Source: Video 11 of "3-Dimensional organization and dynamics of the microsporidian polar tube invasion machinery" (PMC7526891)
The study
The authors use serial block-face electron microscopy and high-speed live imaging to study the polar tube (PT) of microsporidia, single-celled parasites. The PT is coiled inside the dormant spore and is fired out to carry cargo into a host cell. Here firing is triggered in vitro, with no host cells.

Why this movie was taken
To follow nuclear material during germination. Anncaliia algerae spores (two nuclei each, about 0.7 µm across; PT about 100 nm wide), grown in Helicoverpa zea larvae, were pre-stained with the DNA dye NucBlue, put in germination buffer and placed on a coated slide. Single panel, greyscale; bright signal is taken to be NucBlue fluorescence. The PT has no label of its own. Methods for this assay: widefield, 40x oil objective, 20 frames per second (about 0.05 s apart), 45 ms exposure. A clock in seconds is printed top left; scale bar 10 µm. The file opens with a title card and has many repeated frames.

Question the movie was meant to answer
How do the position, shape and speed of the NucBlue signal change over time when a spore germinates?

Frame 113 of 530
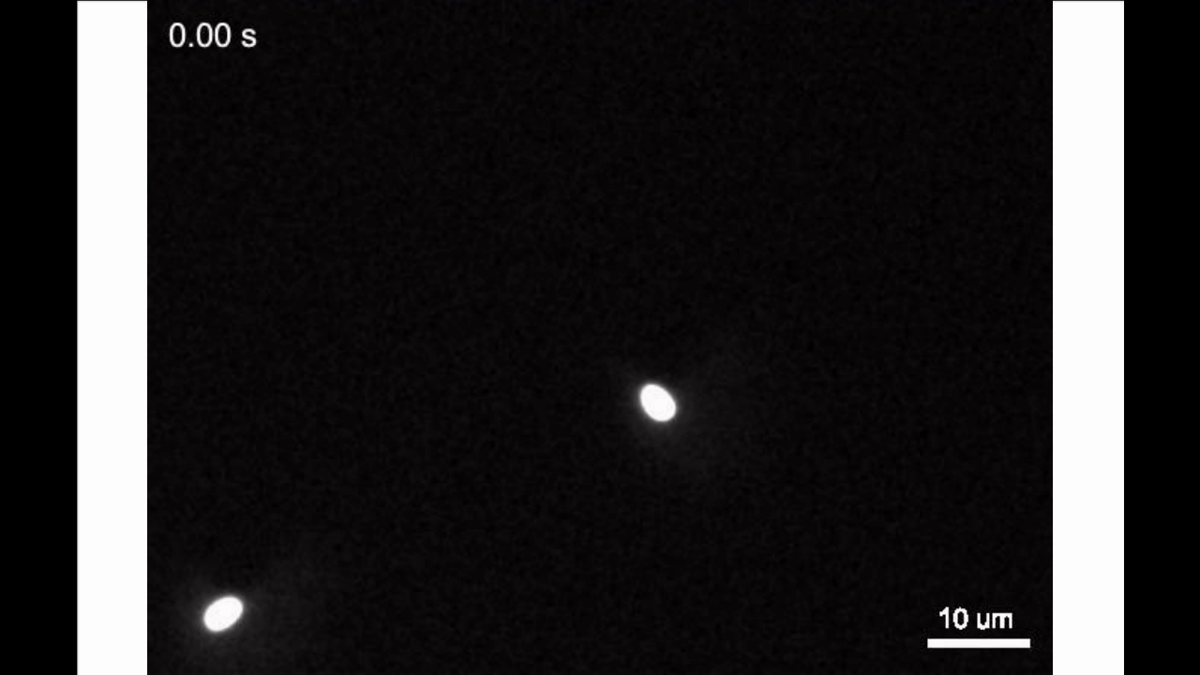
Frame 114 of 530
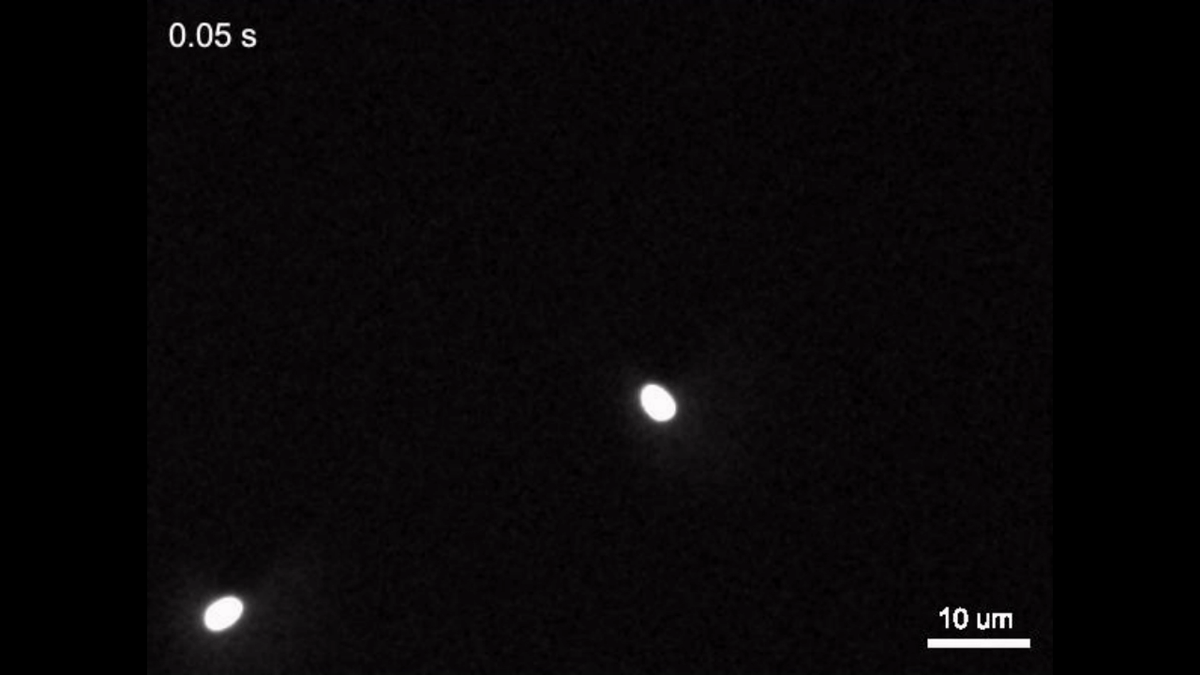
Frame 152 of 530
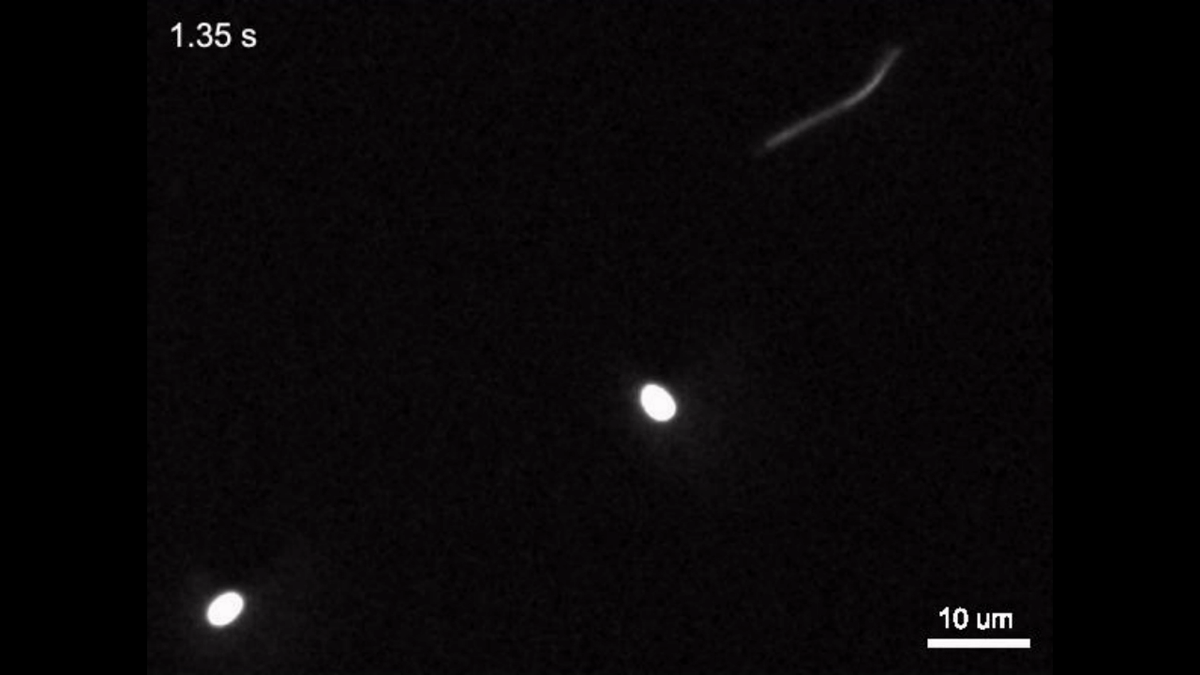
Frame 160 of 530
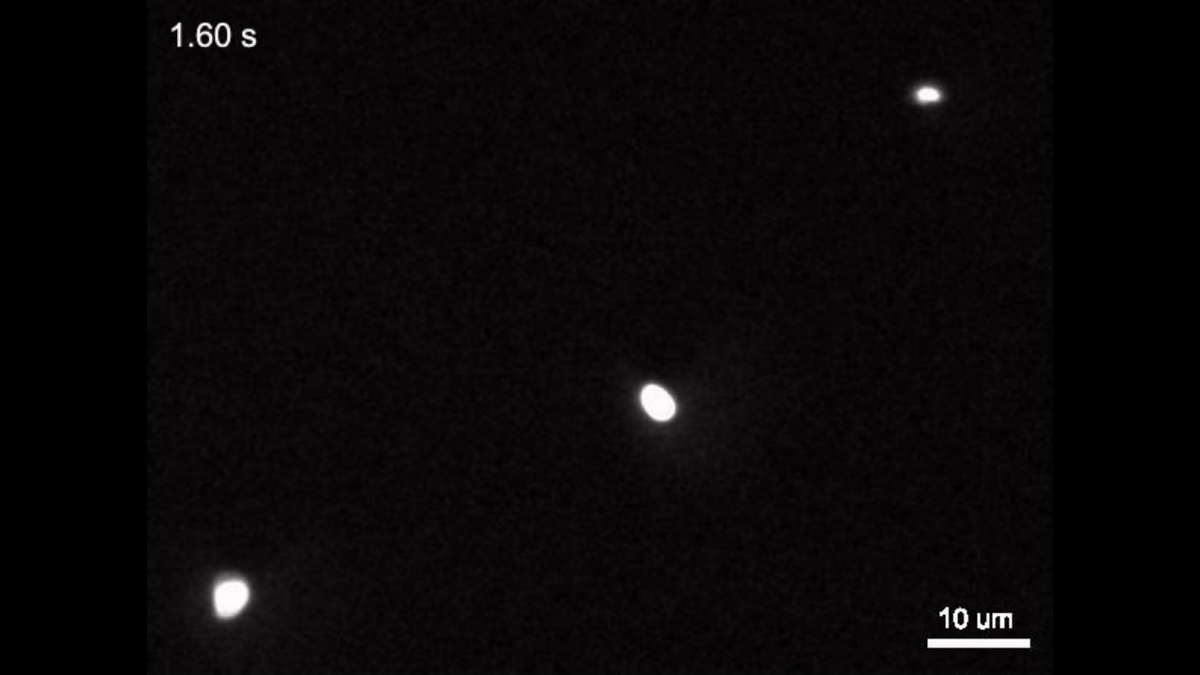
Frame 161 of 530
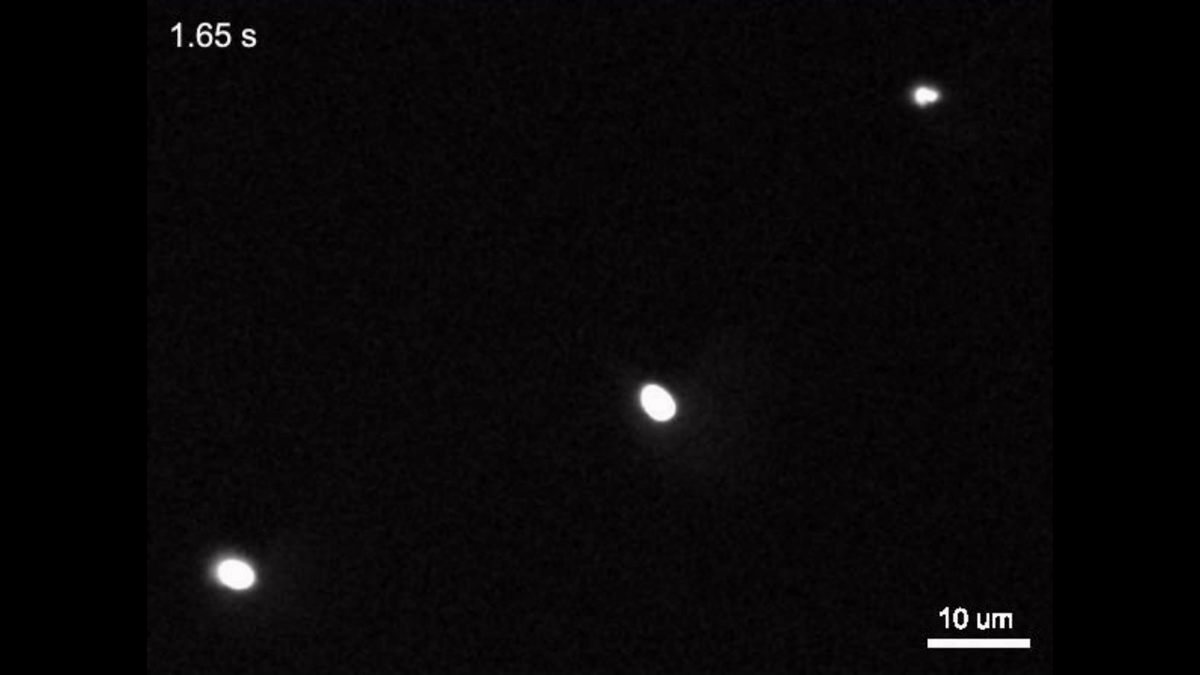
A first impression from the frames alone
The stalled DNA filament is too short to hold two intact nuclei inside a 100 nm tube. Seen: during the slow phase, when blur is small, the NucBlue filament is about 16-17 µm long. Background: two nuclei of about 0.7 µm and a tube about 100 nm wide. Inference: two such spheres total about 0.36 µm³ and would fill about 46 µm of a 100 nm cylinder, more if 100 nm is the outer width. Fitting them into 16-17 µm needs a bore near 165 nm or a loss of roughly two thirds of nuclear volume. One nucleus alone would need about 23 µm. The tube therefore probably dilates around its cargo, or the nuclei lose water and soluble content, or the dye marks only a compact chromatin core. The first two would change how cargo transport is modelled, and the movie supplies the length needed to pose the question.

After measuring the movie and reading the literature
Paused parasite DNA too short for narrow tube
In one filmed spore, DNA paused in the parasite's injection tube forms a thread about 16 micrometres long, too short for two unshrunken 0.7-micrometre nuclei in a 100-nanometre pipe; tube widening, already seen by electron microscopy in related species, would explain it, but tube width was not measured here.

The test that would settle this, tube width beside the nuclei with the envelope labelled, cannot be run on these movies, and no reliable nuclear volume is available. What follows is one measured event and an inference.

A microsporidian spore must send two nuclei down a much narrower tube. In the one event filmed, the paused DNA thread is 15-16 um long at half maximum and at most about 19 um at 10%, with negligible blur. Two 0.7 um spheres would fill 46 um of a 100 nm bore, so unshrunken nuclei need about 157-172 nm. A second spore, read by hand from S11b, gives about 17-18 um. The argument hangs on nuclear size: 0.5 um nuclei would fit with no misfit, and published sizes vary. The Fig 5d scale bar also conflicts with the movie bar and would give about 9 um; S11c positions favour the movie bar.

The pixels add one thing. The thread is about 24 um when fast and 16 um when paused. Blur alone fails as the reason: at 0.40 s it predicts 20 um, 27 um is seen. Signal is conserved to about 10%, being slightly lower early with a tight mask. Whether the thread thickens or packs more densely is untested; its apparent width is optical.

The favoured explanation is that a loaded tube is wider than an empty one. Cryo-EM shows 80-110 nm without vesicles and 120-205 nm with them in N. bombycis, and 60-190 nm depending on content in V. necatrix; reviews list up to 600 nm. Within this paper the evidence is thin. In one complete firing, S3, tube contrast collapses to near the blank level within about 0.2 s as the cargo emerges. In one incomplete firing, S7, it does not collapse, but it does fade slowly by about 25%, correcting my earlier by-eye reading. Contrast also mixes width with density.

The source paper draws both tube and nuclear deformation, and its model shows deforming nuclei. I found no length or volume budget in what I read. The energetics paper assumes a 100 nm cylinder. The nearest known work, PMC10865828, already measured cargo-linked widening directly. New here are only the live budget and the shortening, in one event. Verdict: measurement confirmed, inference partly supported, a new case of a known kind.

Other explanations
1. Nuclei smaller than 0.7 um: 20%. For: 0.5 um removes the misfit. Against: the paper says about 0.7 um, the energetics paper about 1 um, a review 1-2 um or smaller. S10 lobes are blurred and settle nothing.

2. Nuclei lose water or soluble content, or the dye marks only a chromatin core with envelope extending beyond: 20% as main cause, likely a contributor. For: no envelope label here; nuclei inside N. bombycis tubes lacked the DiI membrane signal. Against: no direct evidence; near-conserved signal follows DNA, not volume, so it does not exclude this.

3. Tilt or unresolved waviness: under 5%. 46 um would need about 70 degrees; 30 degrees gives only 18 um. Waviness adds little (inference from S3).

4. Wrong scale: under 5% as a cause; the Fig 5d bar would worsen the misfit.

5. One nucleus only: under 5%. The paper says both enter together, and one alone still needs 23 um.

For the shortening, the rival of motion blur alone was tested and fails. Out-of-focus loss early is possible and could account for the missing 10% of signal.

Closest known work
Nearest: PMC10865828 (opened). N. bombycis cryo-EM: 80-110 nm tubes without vesicles, 120-205 nm with; deformed stained nuclei in the tube; tube called elastic. Same: the tube widens around cargo. Differs: species, static, widths at vesicles rather than nuclei.

PMC10931468 (opened): V. necatrix tomography, 60-190 nm, filled tubes above 120 nm and thin-walled, empty ones narrower and thick-walled. Same idea; other species, no nuclear budget seen.

PMC10468886 (opened) and PMC10381864 (opened): reviews, enlargement up to 600 nm; the second asks how nuclei pass and leaves it open.

PMC10942582 (opened): A. algerae energetics, reuses these kymographs and assumes a 100 nm cylinder; no thread-length argument in the passages read.

PMC12585474 (opened): abstract only, nothing on this point.

PMC7526891: source, opened.

Left as new: a live length-and-volume budget for one A. algerae event, and its measured shortening from about 24 to 16 um.

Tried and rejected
My first reading that the S7 tube stays unchanged (by eye) was wrong: measured, it fades by about 25%. Quoting the S3 loss as 60% is also dropped, because the blank level of about 35-44 was not subtracted and the end value is near it.
First segmentation locked on to the unfired spore; redone with both spores masked. Rows from 1.60 s and at 0.25-0.30 s in a check are contaminated by the fired spore and not used.
Tube width from transverse profiles: diffraction-limited. Nuclear size from S10: blurred. Tilt, saturation and blur-only shortening rejected. Post-exit brightness not compared, the blob saturates.

